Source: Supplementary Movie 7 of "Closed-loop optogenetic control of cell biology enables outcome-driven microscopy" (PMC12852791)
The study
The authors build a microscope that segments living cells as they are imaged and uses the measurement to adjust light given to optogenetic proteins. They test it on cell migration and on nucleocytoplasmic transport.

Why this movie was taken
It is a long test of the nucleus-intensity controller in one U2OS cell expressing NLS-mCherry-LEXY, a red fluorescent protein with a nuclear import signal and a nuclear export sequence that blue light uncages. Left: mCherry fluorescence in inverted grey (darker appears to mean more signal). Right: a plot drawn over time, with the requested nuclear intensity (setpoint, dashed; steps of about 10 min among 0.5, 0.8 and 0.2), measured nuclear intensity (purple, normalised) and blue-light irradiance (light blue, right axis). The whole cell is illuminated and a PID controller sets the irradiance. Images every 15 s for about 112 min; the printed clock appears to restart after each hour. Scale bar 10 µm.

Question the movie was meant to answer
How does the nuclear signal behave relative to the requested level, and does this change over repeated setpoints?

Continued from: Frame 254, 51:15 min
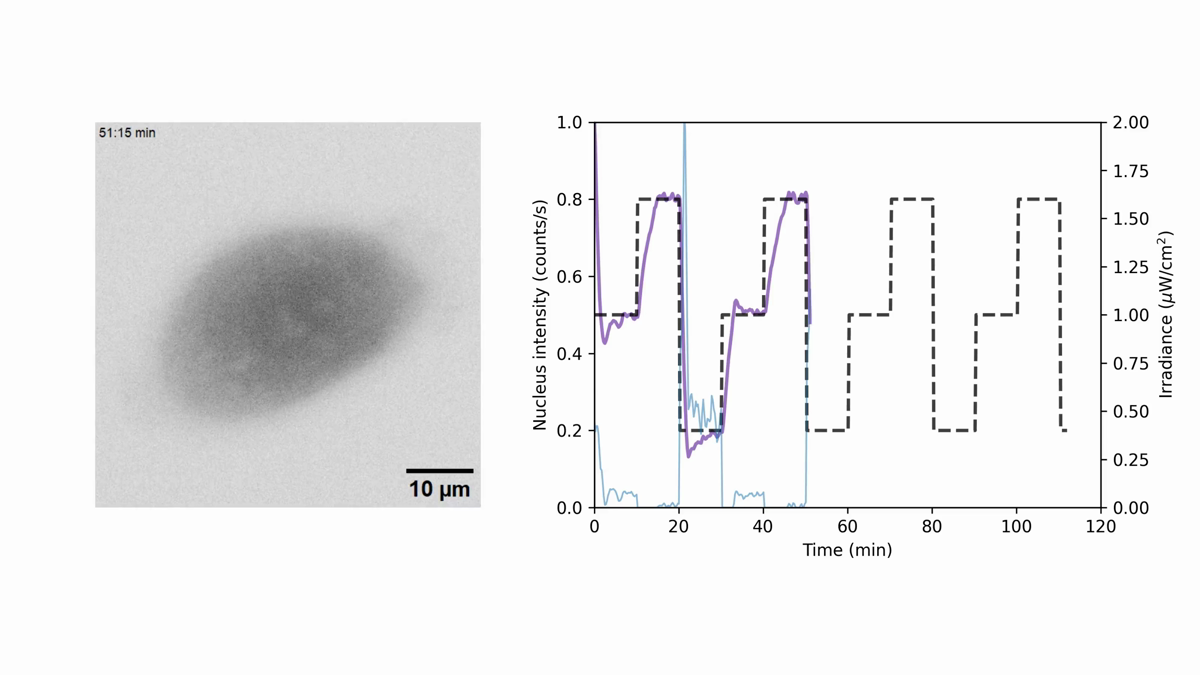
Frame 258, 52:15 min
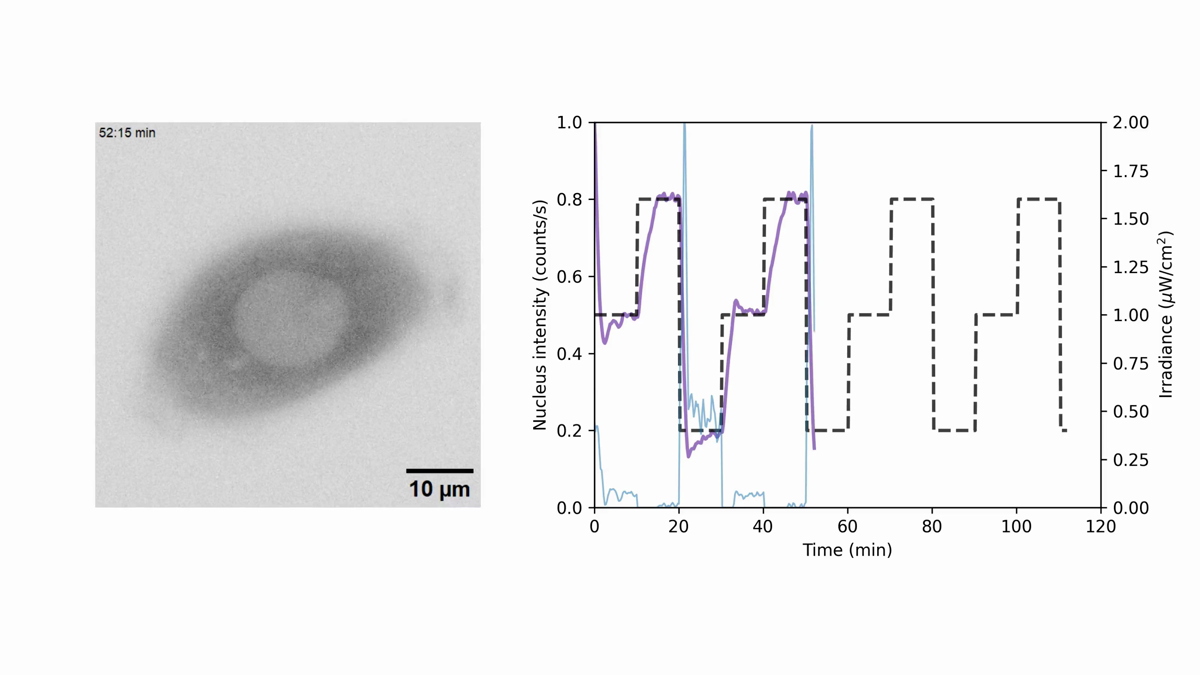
The cell has pumped its reporter out past the 0.2 request, making the nucleus a clear pale compartment inside a fuller cytoplasm. Nuclear mCherry falls on the trace from 0.48 to roughly 0.38, 0.28, 0.20 and 0.15 in successive 15 s steps, one image behind the cell. Allowing for that, the nucleus matches the cytoplasm near 0.3 and is visibly depleted by about 0.2, so later export runs against the gradient, as in the first cycle. The shrinking final steps probably reflect the smaller nuclear pool left for CRM1, with import from the full cytoplasm pushing back.

Irradiance peaks just under 2 µW/cm² and is still about 1.5 as the trace crosses 0.2, then about 0.9 at 0.15. That exceeds the 0.4 to 0.6 that earlier held this level, so the undershoot again comes largely from light withdrawn too late, with LOV2 that stays active a possible addition. The cell repeats deep export with similar light and speed, so transport capacity appears well preserved.

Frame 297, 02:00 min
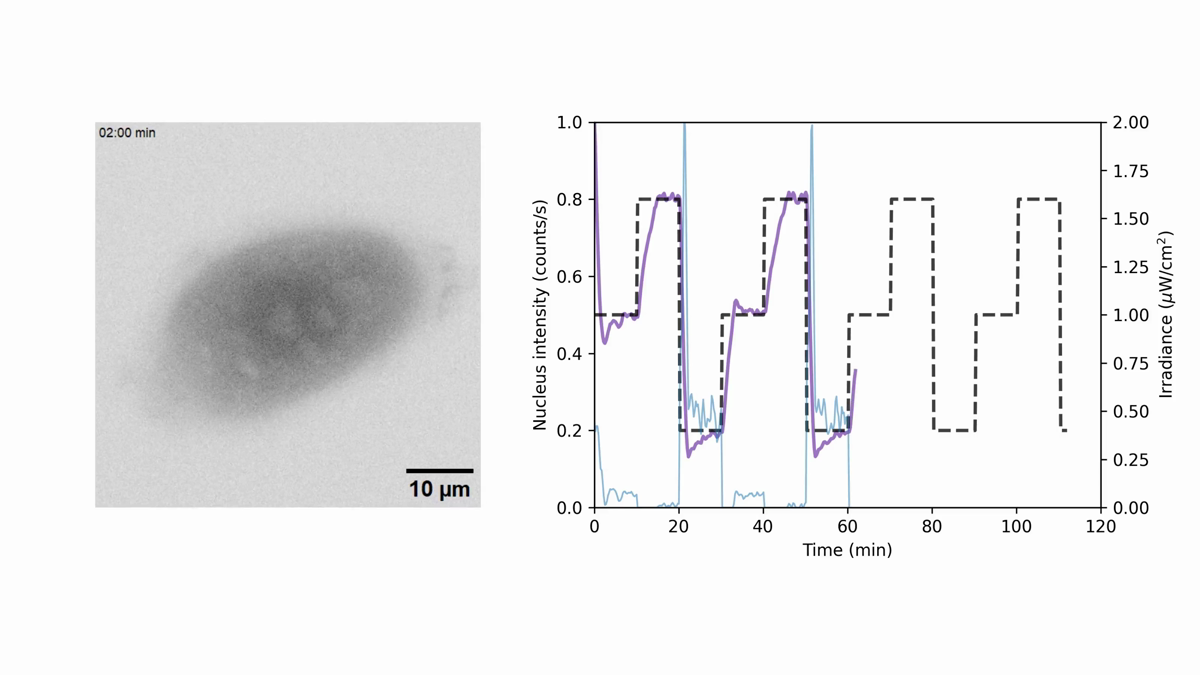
The cell held its nucleus depleted until the request rose, and is now importing the reporter toward 0.5. Nuclear mCherry bottomed near 0.13, then crept back to 0.2 by about 59 to 60 min under a fluctuating 0.4 to 0.6 µW/cm², almost as in the first cycle. The two fluxes therefore still balance at a similar light dose, with no clear sign of weakened transport.

The light went off at 60 min. Thirty seconds later the nucleus was still pale, probably because export signals remained exposed until LOV2 reverted. By 62 min the trace has reached about 0.35, nearly 0.1 per minute once under way, and the presumed nucleoli stand out again in the refilled nucleoplasm. Their pattern has turned by roughly 30° since it was last visible, so the nucleus probably rotated inside the cell while it was depleted, a change unrelated to the request.

The nucleus is already clearly fuller than the cytoplasm. At a matching nuclear level in the previous refill, the cytoplasm was about 8% brighter, and the cell's total signal has fallen about 4 to 5% since the start. That fits a modest loss of fluorescent reporter, probably through bleaching, though a change in cell shape or focus could contribute. The next climb to 0.8 should test this.

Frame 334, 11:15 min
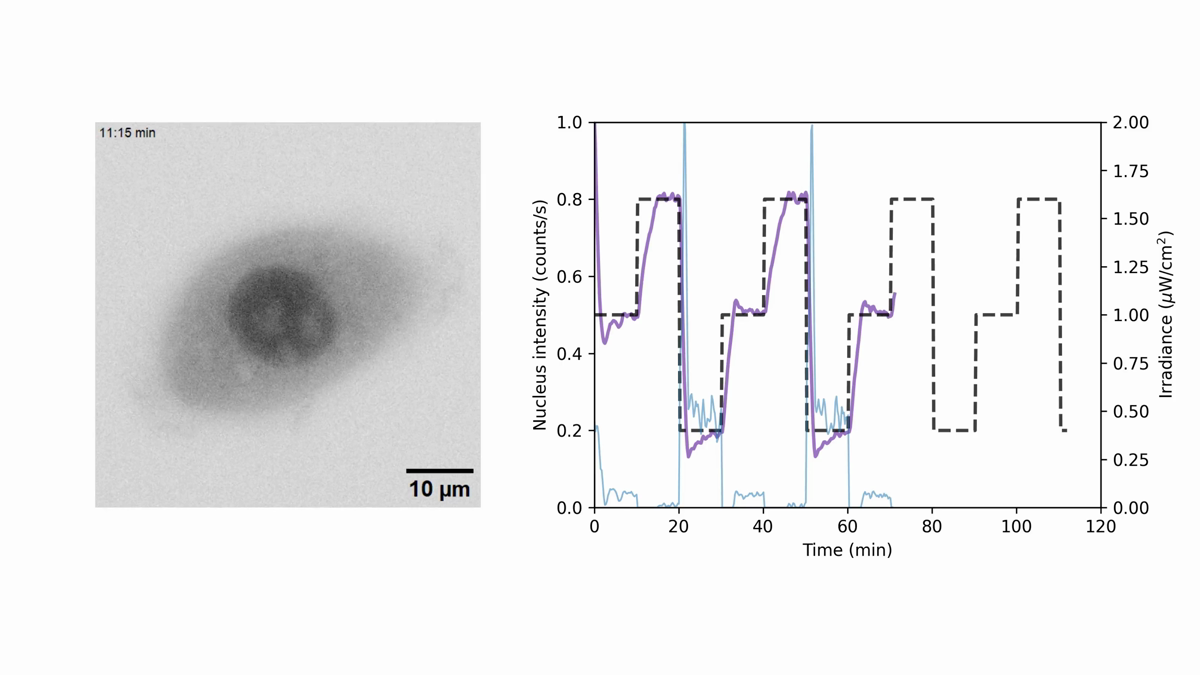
The cell settled at 0.5 for a third time and has just begun importing its reporter toward 0.8. Import carried nuclear mCherry to about 0.53 near 64 min, a small overshoot like the last one, before dim light and renewed export brought it back to 0.50 to 0.52.

Holding that level again took about 0.07 µW/cm², and the cytoplasm is only slightly fainter than at the second 0.5 hold. If the fluorescent pool had shrunk much, import would have less cargo to deliver and less light should be needed to offset it, so any loss is still too small to shift the balance at this level. The cell's margin also reshapes over these minutes, with faint, thin extensions at its ends that are probably lamella or ruffles.

The light went off at 70 min. By 71:15 the nucleus has reached about 0.56 and stands out more sharply around the presumed nucleoli, so import is already gaining. The rest of this climb remains the better test of the pool.

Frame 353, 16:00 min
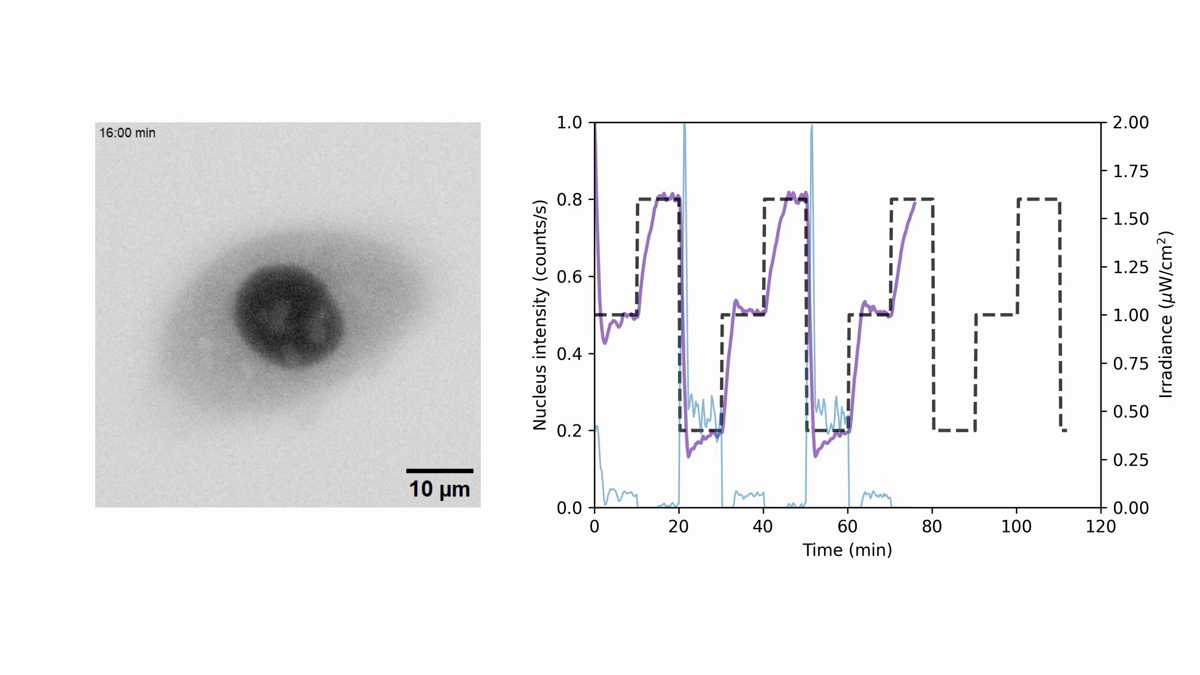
The cell has spent this interval in the dark importing its reporter, and its nucleus has nearly reached the third-cycle request of 0.8. Nuclear mCherry rises from about 0.56 to 0.66 at 72:45, 0.70 at 73:30 and 0.79 at 76:00. The cytoplasm pales as the nucleus fills around the presumed nucleoli, so this is again existing protein being relocated.

Import slows from roughly 0.07 to 0.03 per minute, with the light off throughout. Residual LOV2 activation should by then have faded, so the slowing is probably the cell nearing its dark steady state as cytoplasmic cargo runs down.

The early climb matches the second cycle, but the end lags: 0.8 took about 5 min in the first cycle and 5.5 in the second, and is not quite reached here after 6. This fits a modest loss of fluorescent reporter narrowing the reserve above 0.8, although slightly weaker import or a focus change could do the same. Whether any light is needed to hold 0.8 should help show how much reserve remains.

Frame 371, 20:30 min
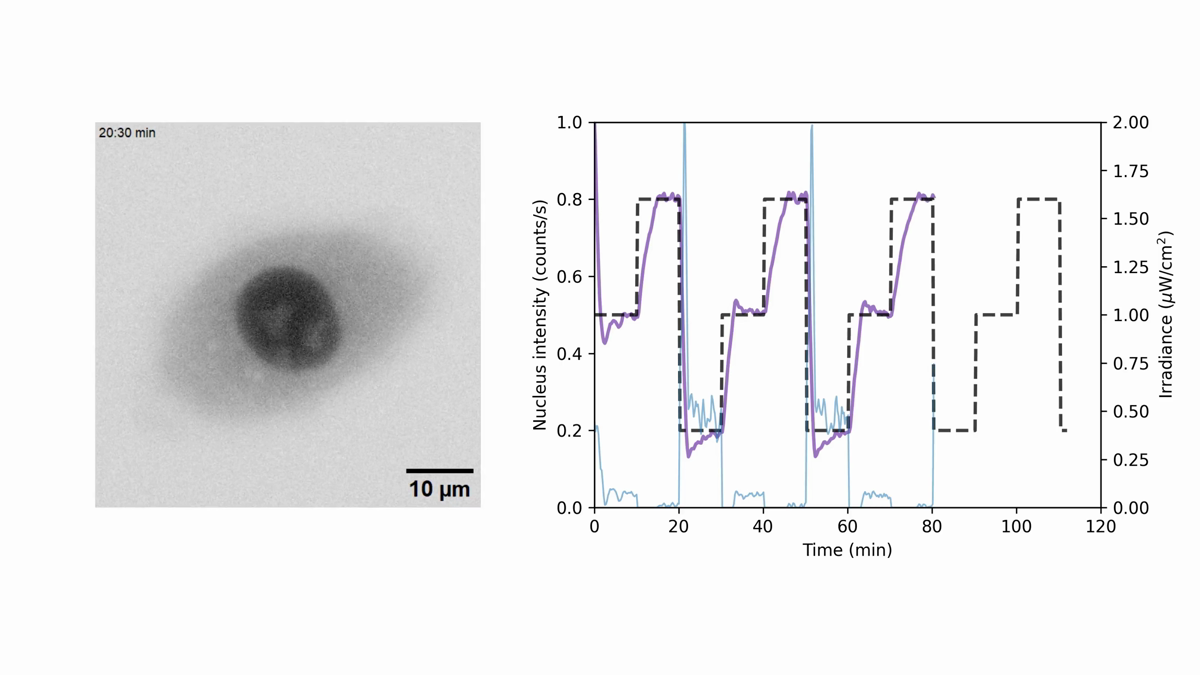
The cell finished its third refill, held 0.8 for nearly four minutes, and is now being pushed back into export. Import carried nuclear mCherry to 0.8 by roughly 76:15, then to about 0.81 to 0.82. It stayed there with the light almost off, apart from what look like very dim, brief pulses.

This partly answers the reserve question: import alone could still take the nucleus slightly past 0.8, so any loss of fluorescent reporter has not yet put this request out of reach. The climb has nevertheless lengthened from about 5 to 5.5 to 6 min over three cycles. The cytoplasm left behind at 0.8 is now about 9% fainter than at the first hold, so importins are filling the nucleus from a smaller remainder. A slowly shrinking pool explains both, and the unchanged nuclear level gives no sign of weaker import.

At 80 min the request fell to 0.2 and strong light returned, its height partly hidden by the setpoint line. The trailing trace is still about 0.8, but in the image the nucleus has already lost about 7% of its signal and the cytoplasm is a little fuller. Export has therefore started about as promptly as in the first cycle.

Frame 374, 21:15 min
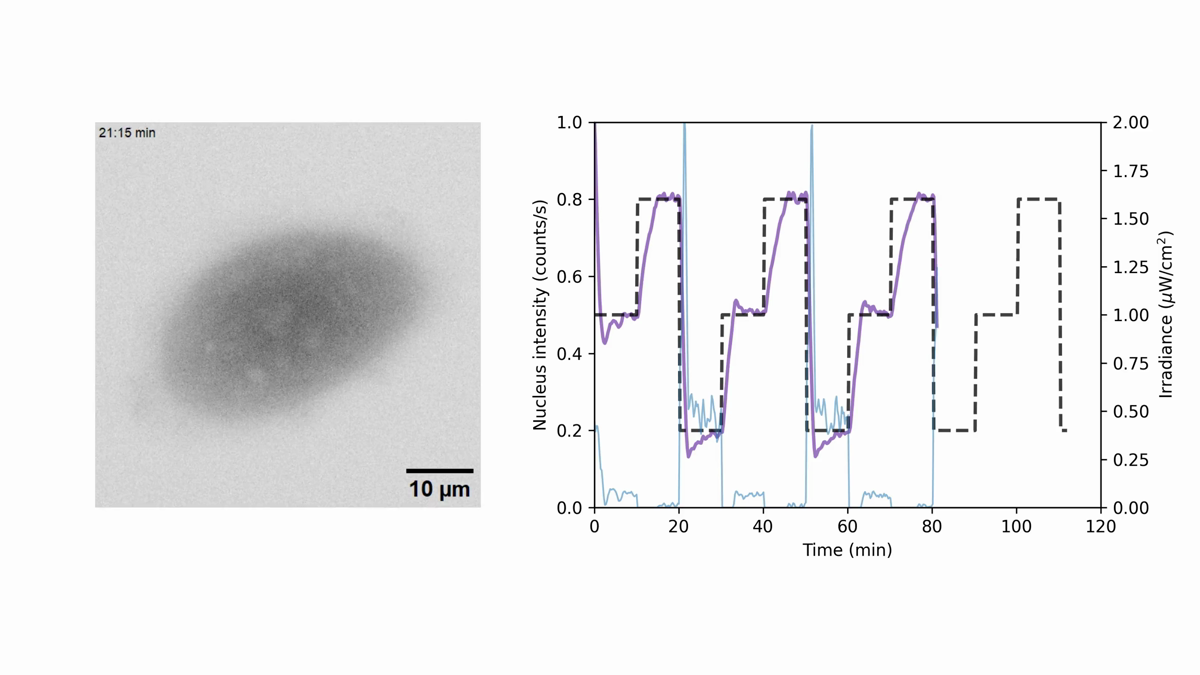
The cell is exporting its reporter at full pace for a third time. Nuclear mCherry falls on the trace from about 0.8 to roughly 0.73, 0.59 and 0.47 in successive 15 s steps. The first step is the smallest, as in earlier exports, probably because it takes a few seconds to activate LOV2 and load CRM1 after the light returns. Meanwhile the cytoplasm fills until the nucleus blends into it, marked mainly by its presumed nucleoli.

At the same point, the first two cycles stood near 0.45 and 0.48, so export remains just as prompt after about 80 min. The setpoint line hides the irradiance peak, so a stronger dose compensating for weaker transport cannot be excluded.

The image is a step ahead of the trace, with the nucleus already near 0.37. At this moment the nucleus holds about as much signal as it did in the first export, but the cytoplasm around it is about 10% fainter. That fits the modest loss of fluorescent reporter suggested by the slower refills, not a large one. The 0.2 request is still unmet.

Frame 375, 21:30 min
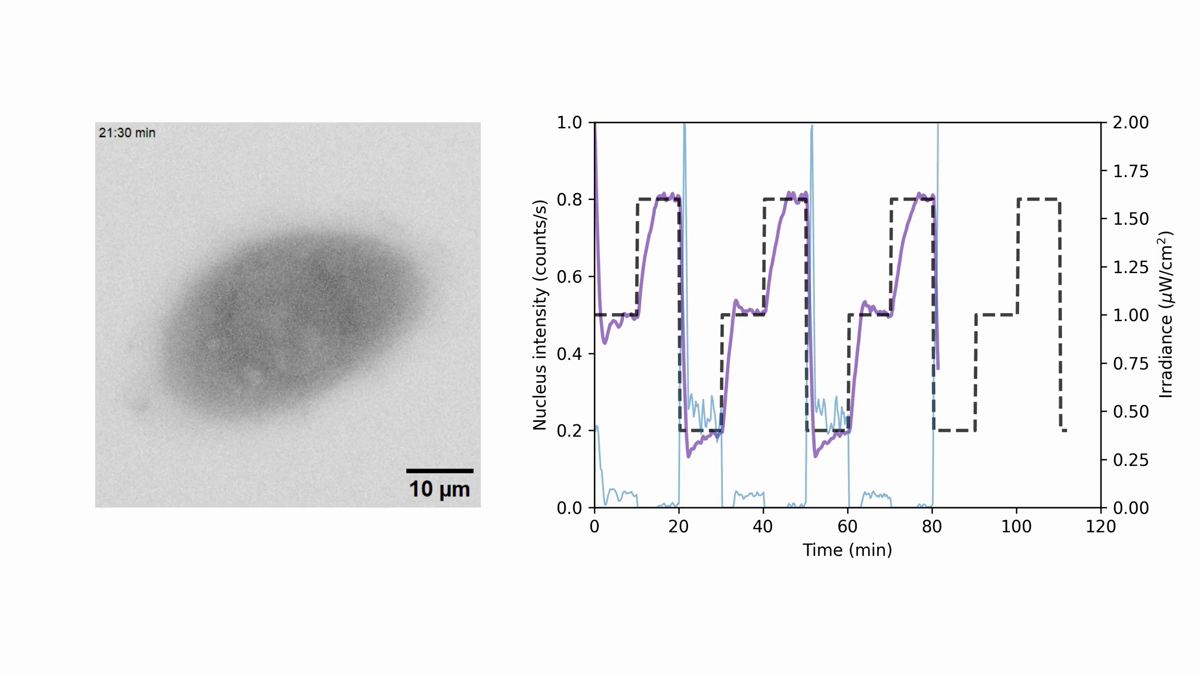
The cell has carried its export to the balance point, so the reporter is starting to leave the nucleus against its gradient. Nuclear mCherry falls on the trace from about 0.47 to 0.36 in one 15 s step, with the cell itself near 0.27, and the central nucleus has become slightly paler than the fuller cytoplasm flanking it. Simple equilibration could not produce that reversal, so CRM1 export is probably still outrunning import.

At this point the first two cycles stood near 0.34 and 0.38 on the trace, so the pace of export is little changed after 81 min. The cytoplasm is about 7% fainter than at the same stage of those cycles, so the reporter leaving the nucleus joins a slightly smaller pool.

The irradiance pulse is now visible and again reaches the top of the plotted range, as before. This makes a much stronger compensating dose less likely, but any excess above 2 µW/cm² would be cut off. The step is slightly smaller than the last one, perhaps because CRM1 has less nuclear cargo. The 0.2 request is still unmet.

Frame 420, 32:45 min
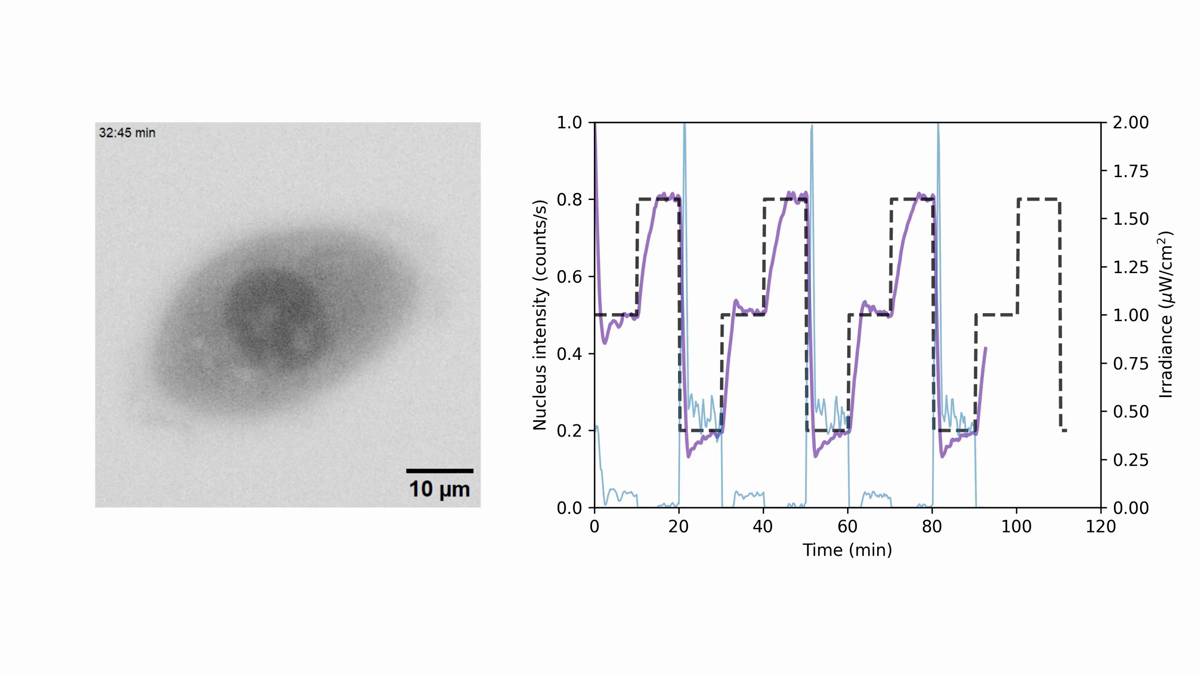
The cell drove its nucleus past 0.2 for a third time, held it depleted, and is now importing its reporter toward 0.5. Nuclear mCherry bottomed near 0.13, then crept to about 0.2 under a fluctuating 0.4 to 0.6 µW/cm². The undershoot, slow recovery and light dose closely match earlier cycles, so the export-import balance at low nuclear level is well preserved.

With the light off since 90 min, the nucleus first blends into the cytoplasm by 91 min, then stands out clearly at about 0.41, while the cytoplasm pales. It had reached about 0.46 at this stage of the first cycle, so refilling is modestly slower. That again fits slightly less cargo or weaker import.

The cytoplasm now holds about a tenth less signal than at the same stage of the first cycle, although the nucleus is also slightly emptier. Reporter missing from both compartments at once points to a smaller fluorescent pool rather than to weaker import alone, which would leave more in the cytoplasm.

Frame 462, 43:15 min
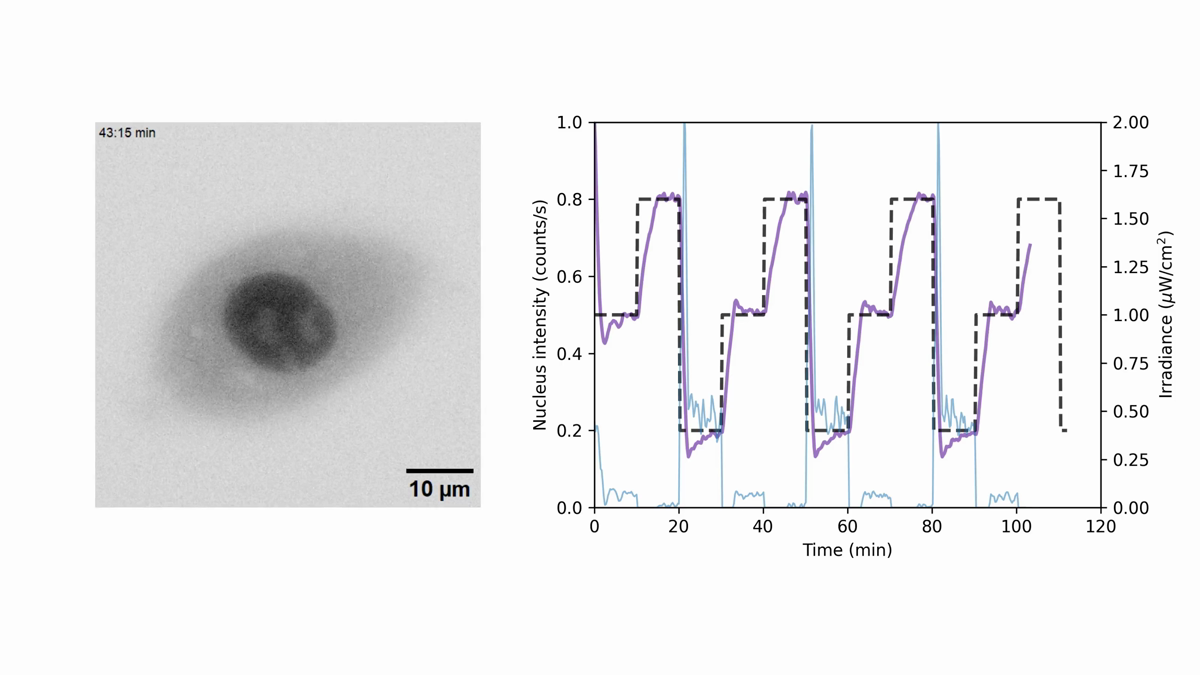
The cell settled at 0.5 for a fourth time and is now importing its reporter toward 0.8. Import carried nuclear mCherry to about 0.53 near 94 min, then returning dim light strengthened export enough to bring it back to roughly 0.50 to 0.52. Holding it there took about 0.05 µW/cm² on average, swinging between roughly 0.03 and 0.08, against a steadier 0.065 in the two previous holds. Less export was therefore needed to offset import, as expected if importins now have less cargo. Although the refill from 0.2 was modestly slower than in the first cycle, the cell still met the request early, with the same small overshoot.

The light went off at 100 min, and the nucleus has since risen to about 0.58 by 101:30 and 0.68 by 103:15 while the cytoplasm paled, again showing relocation. This pace, roughly 0.06 per minute, closely matches the third climb, so any loss of fluorescent cargo or import strength has not yet slowed the early rise further. The final approach to 0.8, where the third climb lagged, is the more sensitive test.

